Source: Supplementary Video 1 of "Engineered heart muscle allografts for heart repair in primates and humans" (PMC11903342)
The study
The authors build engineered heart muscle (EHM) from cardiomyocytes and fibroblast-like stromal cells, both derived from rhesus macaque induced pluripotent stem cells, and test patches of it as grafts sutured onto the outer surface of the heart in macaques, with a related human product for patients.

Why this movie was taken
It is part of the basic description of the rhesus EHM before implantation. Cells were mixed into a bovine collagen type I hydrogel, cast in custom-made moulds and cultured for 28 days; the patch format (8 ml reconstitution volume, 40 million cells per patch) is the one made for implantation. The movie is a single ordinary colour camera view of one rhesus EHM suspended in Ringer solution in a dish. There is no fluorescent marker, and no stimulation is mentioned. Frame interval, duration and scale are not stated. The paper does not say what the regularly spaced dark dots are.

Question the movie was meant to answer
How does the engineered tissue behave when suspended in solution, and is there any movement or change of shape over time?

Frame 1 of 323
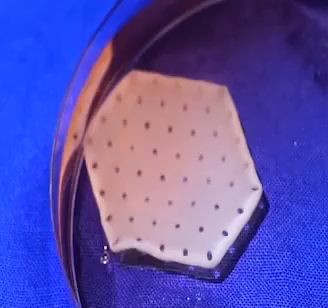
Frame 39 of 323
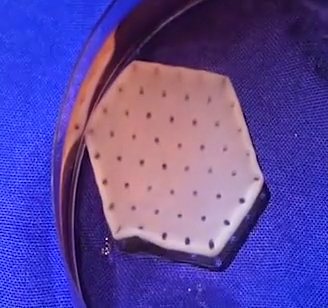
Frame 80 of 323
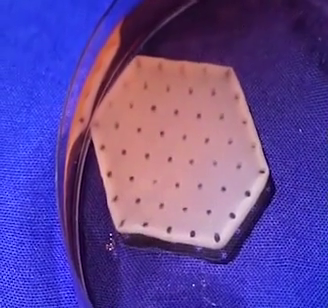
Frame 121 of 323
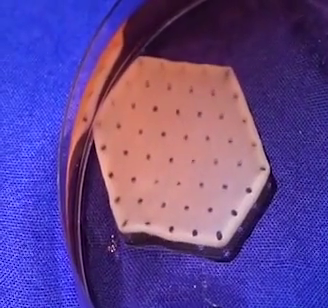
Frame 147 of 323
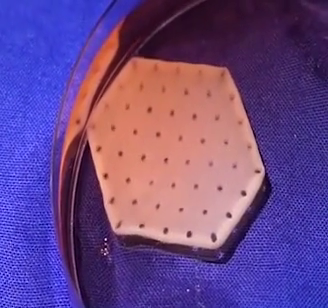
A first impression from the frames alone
The circuit is uneven: two groups of regions look nearly half a cycle apart, which may be a see-saw and not a smooth rotation. Seen in the notes' timings: far side, curled corner and wall side reach their shortest state close together (for example 197, 201 and about 206, then 231, 234 and about 238), while the opposite edge and far corner form another cluster between them (215 and 221). The long steps, about 8 to 12 frames, fall mainly between the clusters. Inference: this may be two domains alternating, a standing bending mode of the floating sheet, or a circulating wave with two slow-conduction stretches. The summary's single travelling wave is not the only pattern that fits.

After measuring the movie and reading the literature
Heart patch beats in a lopsided rotating pattern
In the one macaque heart-muscle patch filmed, contraction timing circled once around a point near the middle in all nine beats measured, while the outer rim fell into two groups about 0.4 of a cycle apart; whether an electrical wave drives this is untested.

No electrical or calcium recording exists for this movie, so re-entry is an inference; the evidence is mechanical, from one patch over nine cycles.

The patch is a perforated hexagon of macaque engineered heart muscle floating in Ringer solution. The first reader saw regions shortening in two groups nearly half a cycle apart and asked whether this is a see-saw and not a smooth rotation. I tracked the holes through 323 frames and measured local area around 47 of them. The beat repeats every 32.8 frames. Total area changes about 0.8% while local swings average about 3%, so regions contract at different times.

At the rim the reader is right. Fifteen of 21 rim holes shorten within about ten frames of one another, the other six about 0.4 cycle later, and none between. Two plateaus beat a steady ramp in 9 of 9 cycles (0.88 against 0.58 overall). Inside, a ramp usually fits better: 7 of 9 cycles on the inner ring, 8 of 9 with one tie on the middle ring. Fitted to all holes together, two plateaus still win (0.75 against 0.52).

A pure see-saw predicts no net turning of phase. Phase turned once around three nested loops in 9 of 9 cycles, also after whole-patch motion was removed. Each cycle had exactly one singular point, in one of two nearby triangles. Inner and middle loops still turned when every rim hole was discarded, so the curling edge does not create the interior result.

In a flat elastic model, rotating activation gave this turning in 93% of runs; synchronous, planar, focal and delayed two-domain activation in none; exact antiphase domains in 3.5%. Adding random bending brought the non-rotating models to 3-4% and cut the rotor to 30%, or 19% with passive areas. Several measurements disfavour a simple rotor: y-strain and rim distances do not turn, waveform asymmetry is mixed, and the rim is more plateau-like than any rotor modelled. A non-re-entrant wave plus bending is therefore a serious rival, about one in three.

My reading: contraction phase circulates, and the rim groups into two regions, probably through bending or passive stretch. "Not a smooth uniform rotation" is supported; "see-saw instead of rotation" is not.

The paper says only that spontaneous contractions are readily observed; no figure viewed maps timing across a patch. Spontaneous circulating waves in human iPSC rings are known, as are motion-mapped spirals in drugged sheets. What remains new is this case in one implant-format patch. It says nothing about implanted grafts, where the authors report no arrhythmia.

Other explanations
1. Pure see-saw (one standing mode or two antiphase domains). For: rim clusters 0.42 cycle apart, dominant single mode, better all-hole fit. Against: needs one mode; second mode is 26%, and winding is present in 9/9 cycles on all loops. About 2%.
2. Non-re-entrant wave, or two delayed domains, plus bending or passive stretch at another phase. For: sums of two modes can rotate; in models 3-4% of such runs wind on all loops with bending added; mixed waveform asymmetry, missing y-strain winding and rim plateaus fit it. Against: needs a tuned phase, and winding persists in the interior with rim holes dropped. About 30-35%; the serious rival.
3. Re-entry with two slow-conduction stretches (one of the reader's options). For: large rim steps at top and left. Against: the uneven-speed rotors tried do not reach the rim plateau score (0.75-0.81 v 0.88). A variant of the main reading; not separable without electrical or calcium maps.
4. Camera motion, whole-patch tilt, rocking or tracking noise. The patch does move 0.1-0.5 pixel against dish and cloth at the beat period, and whole-patch affine terms of 0.1-0.5% are locked to it, so some rocking or net strain is present. Removing the affine part leaves winding in 9/9 cycles. As sole cause, below 2%.
5. Liquid sloshing that bends the sheet. Not separately testable; falls under rival 2.

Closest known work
Nearest, opened: PMC7070090, human iPSC tissue rings in which circulating waves arise spontaneously at about 2-4 Hz, about 2 cm/s, by calcium imaging. Same: spontaneous sustained circulation in free iPSC heart tissue. Left as new: a rotating mechanical phase in one solid perforated implant-format rhesus patch, with two rim plateaus; its electrical basis is untested, whereas theirs was imaged.
PMC5715012 (opened): spiral waves, anchored or meandering, mapped from contractile motion in human iPSC sheets after an IKr blocker. Same: rotor read from motion. Differs: drug-induced, small sheets on a probe.
PMC13710728 (opened): rotors in human engineered heart tissue by optical mapping after QT-prolonging conditions or cryoinjury; differs by provocation.
PMC8410032 (opened): large human EHT patches described as beating synchronously; no patch re-entry in the passages read.
PMC10604593 (opened): review of in vitro arrhythmia models.
PMC7031392 and PMC4452796 (abstracts only): model of circulating waves in rings; re-entry incidence in rat monolayers.
My ten or fewer searches found no paper reporting a rotating beat in an implant-format EHM patch.

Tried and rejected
Pure standing or see-saw mode: rejected. Smooth uniform rotor: rejected for the rim (model ramp about 0.97, data 0.58). Waveform asymmetry as a test of active versus passive regions: mixed, counts against a simple flat rotor. Hole-to-hole distances: winding -1 on inner and middle loops, 0 on the rim. Strain components: x winds -1 on all loops, y does not. Whole-pattern similarity: too low to discriminate (best about 0.7). Robustness: wider neighbourhoods and a second area measure give -1 on all loops; in a stricter estimate that drops a rim hole with too few neighbours (also with shorter and longer detrending), inner and middle wind -1 and the outer loop could not be scored. Three of 47 leave-one-out runs lost all-three winding. A first motion-reference test crashed in a check and was rerun in a check. No rate or speed is given because the frame interval is unstated. The model is flat and linear; bending was mimicked only by random added patterns.

